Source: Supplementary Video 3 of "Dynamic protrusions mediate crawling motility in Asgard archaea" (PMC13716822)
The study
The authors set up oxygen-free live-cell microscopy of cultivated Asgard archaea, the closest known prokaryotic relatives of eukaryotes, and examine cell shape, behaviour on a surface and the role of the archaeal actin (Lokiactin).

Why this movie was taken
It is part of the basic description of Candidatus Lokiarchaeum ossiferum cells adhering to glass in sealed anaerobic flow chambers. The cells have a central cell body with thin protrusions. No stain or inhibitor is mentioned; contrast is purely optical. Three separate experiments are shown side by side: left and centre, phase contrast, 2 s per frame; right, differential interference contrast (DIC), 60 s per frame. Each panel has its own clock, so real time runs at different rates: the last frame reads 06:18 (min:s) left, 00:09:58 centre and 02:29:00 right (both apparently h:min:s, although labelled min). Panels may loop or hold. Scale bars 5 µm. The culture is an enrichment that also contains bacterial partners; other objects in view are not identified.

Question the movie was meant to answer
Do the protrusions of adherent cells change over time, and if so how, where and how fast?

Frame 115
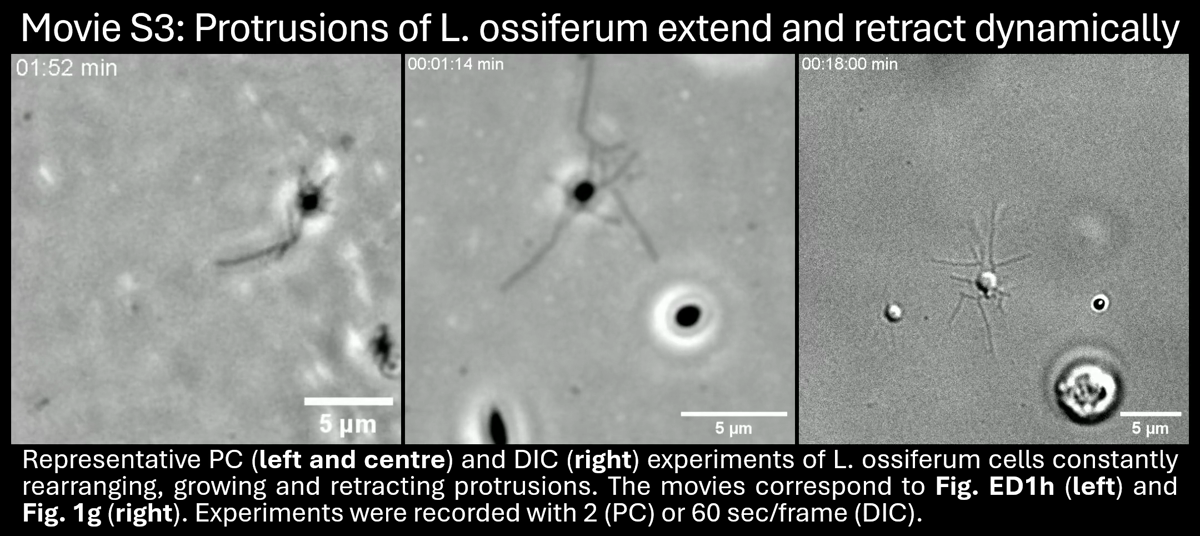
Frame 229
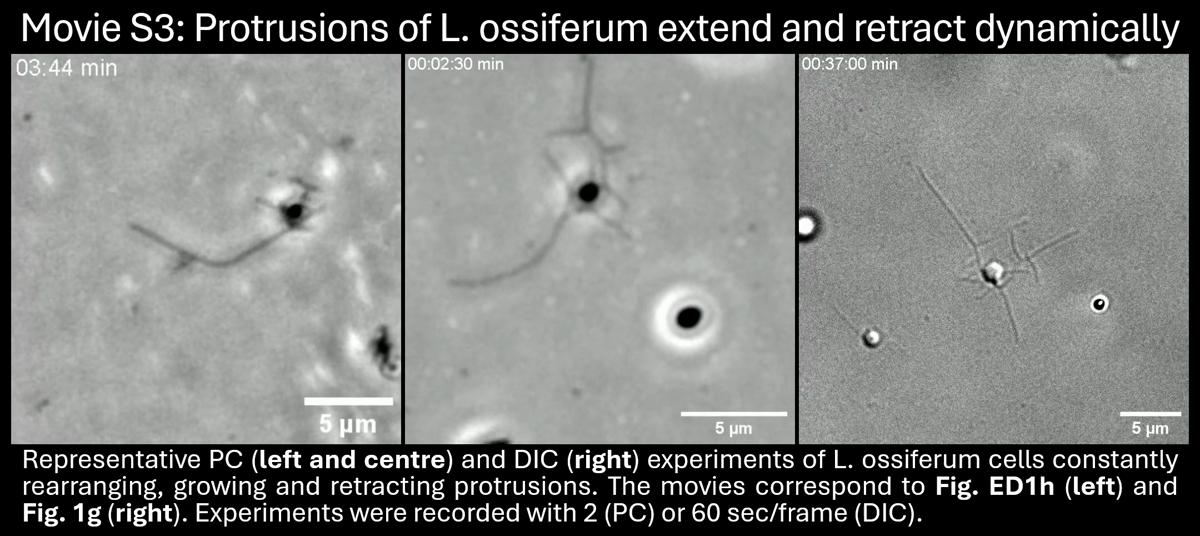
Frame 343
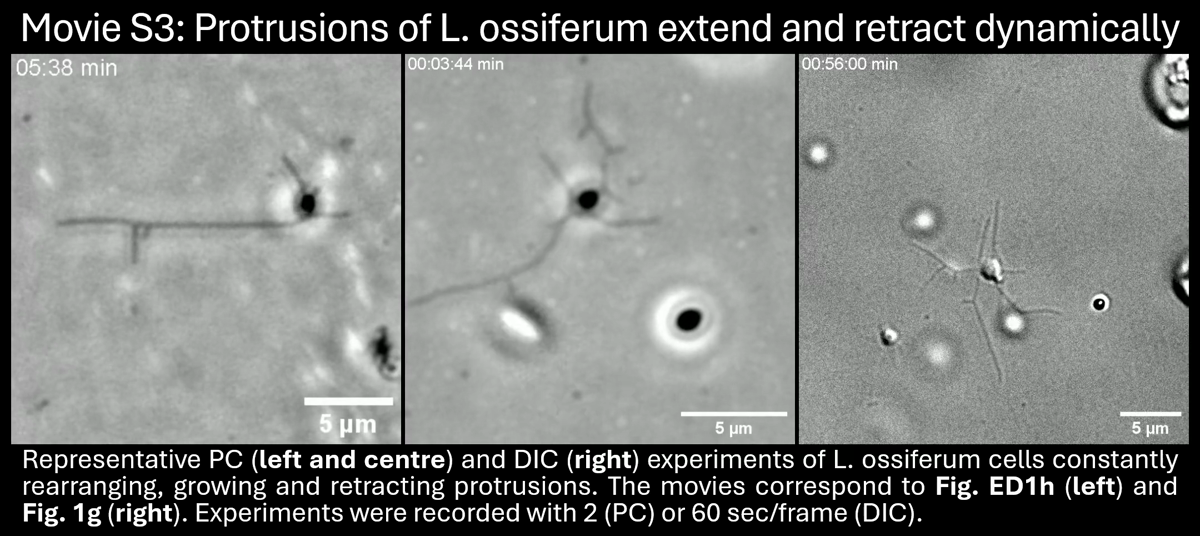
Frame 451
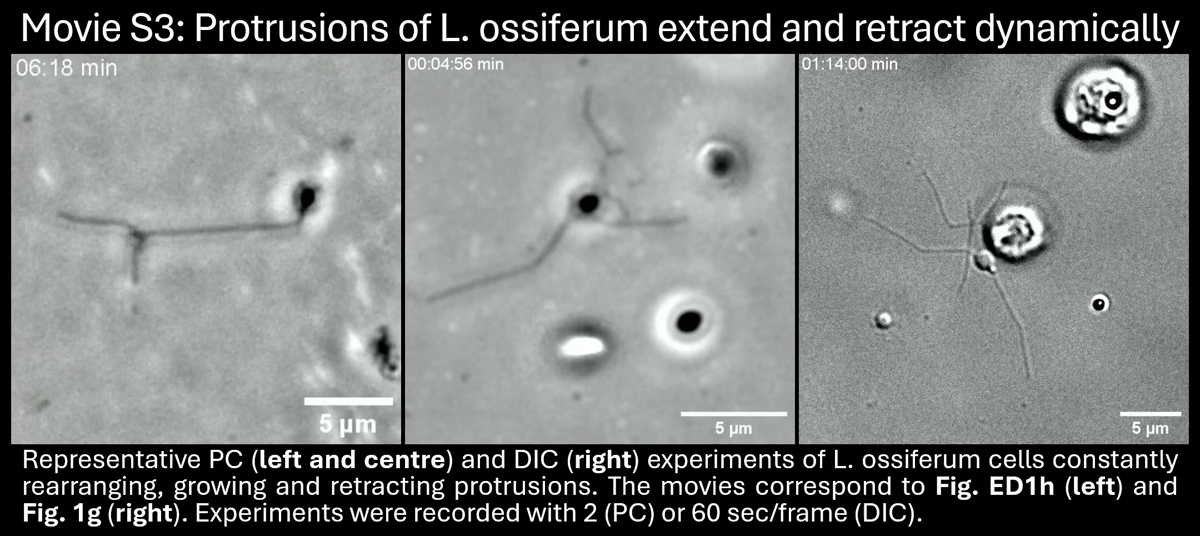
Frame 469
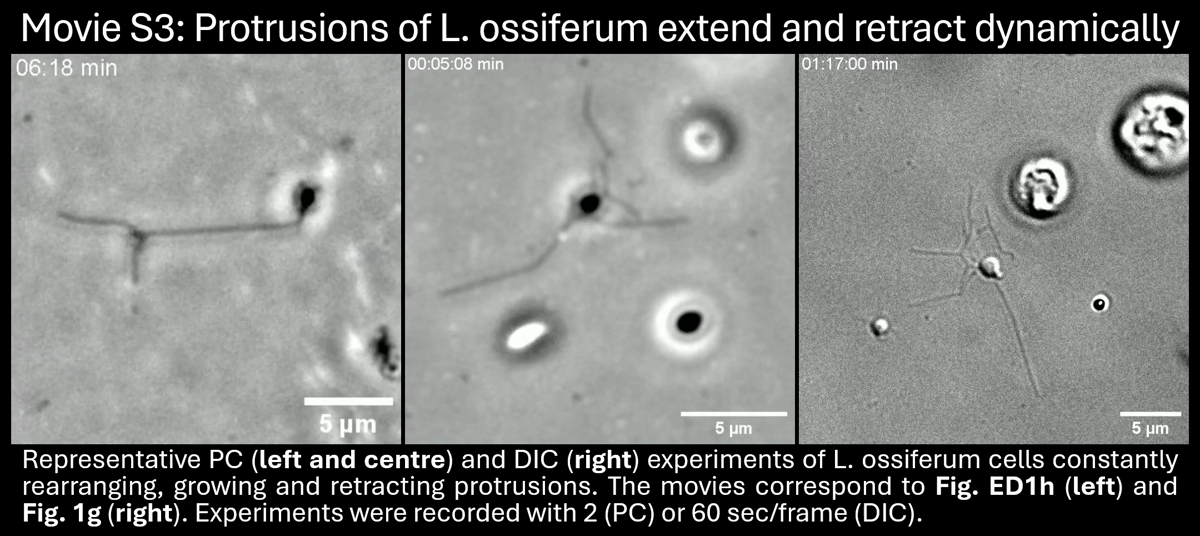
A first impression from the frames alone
The cell body lunges about 1 µm toward its long arm, then springs back, so part of the arm's 'growth' may be shaft paid out by the retreating body. Seen: between about 02:58 and 03:24 the body moves roughly 1 µm toward the long arm and stays there to about 03:48. By 04:16–04:40 it is back near its earlier place, while fixed debris in the same panel does not move. The notes describe only the lunge. The return overlaps the main lengthening of the arm (10 to 14 µm, 04:04–04:40), so up to about 1 µm of that gain may come from the body moving away from an anchored arm. Inference: the body is elastically suspended between opposing tethers, and a brief imbalance displaces it reversibly. Such tug-of-war could be a precursor of crawling, which would matter in a wall-less archaeon.

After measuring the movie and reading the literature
Cell body shuttles while its arm keeps growing
In one archaeon the cell body jumped 1.5 µm toward its longest arm and moved nearly all the way back within about a minute, while the arm's tip kept advancing over the glass at about 2 µm per minute, so length measured from the body first shrank and then seemed to grow too fast.

What is not known comes first. Tension and elastic return cannot be tested in this movie, and the indirect test goes against a general restoring force: of five detected jumps of this body, one reversed fully. The steady-tip result rests on one event in one cell. The source figures could not be viewed.

The cell in the left panel has a compact body, a cluster of short arms and one long arm bent at an elbow. Tracking confirms the reader's event. From about 03:12 the body moves 1.50 µm toward the base of the long arm within about 16 s, stays about 40 s, and returns 1.35 µm, ending 0.16 µm from its start. Debris moves by 0.03 µm or less, and the threshold hardly alters the result.

The frames show what changes around the body. It first sits above the arm base on a short neck. At frames 205-209 the neck disappears, while the rear arms stay attached and are drawn out like a tent. Around the return a new arm grows to the right and the rear strands shorten. This fits a body held between attached arms whose balance tips one way and then the other. The pull is inferred. 'Springs back' goes too far: the return is slower, stepped, coincides with a new arm, and later overshoots by 0.6 µm.

During lunge and return the elbow is fixed on the glass. The tip advances at 2.3, 1.9 and 2.0 µm/min through lunge, pause and return, whereas contour length from the body changes at -4.9, +2.6 and +5.7 µm/min. In the return, 1.2 µm of the gain comes from the body leaving the elbow and 0.9 µm from the tip. So the reader's suspicion holds for this window. The tip is not constant throughout, at 3.8 µm/min before and 2.7 after, and the arm lengthened by 2.5 µm, not the 4 µm stated, between frames 247 and 283. Where the new shaft came from cannot be told without a label.

Of three usable body tracks, two show an out-and-back excursion: this cell and one in Video 4, which went out 1.2 µm and back 2.0 µm. The centre cell shows none. Tips were not measured in the second cell.

The paper describes sudden displacements and spring-like protrusions, as did a reviewer. Left as new are the measured reversal and the two-frame comparison. Growth rates were measured after stabilising on the body, where this event gives false retraction and false growth; the effect on published averages is untested. Overall this is an ordinary kind of event for a crawling cell, with a modest measuring caution.

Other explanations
(1) Stage drift or registration: excluded by debris SD of 0.03 µm or less. <1%.
(2) Centroid artefact from merging with the dark arm base: threshold changes alter the shift by only a few per cent and the body visibly moves past fixed specks. 2%.
(3) Body rolling or leaving focus: dark area stays about 180-280 px; may contribute, does not give 1.5 µm. 4%.
(4) Flow or a collision: no passing object seen in the crops. 3%.
(5) Restless migration as already described, the return being chance: the same body also jumps at frames ~67-73, ~297 and ~339-347, and most jumps did not reverse fully. About 15% as the whole account without a shift of attachments; it also overlaps with active re-pulling and is not excluded by two cells.

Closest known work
PMC13716822 (opened), nearest: same organism and movie; reports sudden displacement, pulling, spring-like protrusions and direction changes. What is left as new: one measured reversible excursion (plus one in Video 4), and the simultaneous glass-frame and body-frame arm rates in one event.
PMC4263163 (opened, keyword passages): Pseudomonas on type IV pili alternates slow pulls with slingshots about 20 times faster. Same: a body held by several attached appendages jumps. Differs: bacterial pili; no out-and-back or arm-growth measurement in the passages read.
Not opened, abstracts only: PMC5385500 (model of multi-pilus motion), PMC9834061 (L. ossiferum actin and architecture), PMC2910478 (filopodia link protrusion and contraction).

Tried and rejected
A first registration call failed and a first ridge tracer returned nothing; both replaced. Elbow detection is unreliable after about frame 277 (jumps as the arm straightens), so those elbow values are not used. Rates in frames 205-211 and 251-257 rest on four points and are dropped. The Video 4 bottom-left tracker lost the cell; the top-left trace shows a ~0.7 µm dip that was not checked by eye; neither is counted. The Video 4 reference speck has a 0.9 µm jump near frame 40, probably tracker relocking, and is steady over the frames used. The centre-panel reference drifts about 0.75 µm slowly over the recording. Part of the contour loss during the lunge is the neck disappearing, i.e. a change of path and not of arm material. An earlier draft extended the decoupling idea to trailing arms and to the match of growth and migration speeds; that was untested and is withdrawn.

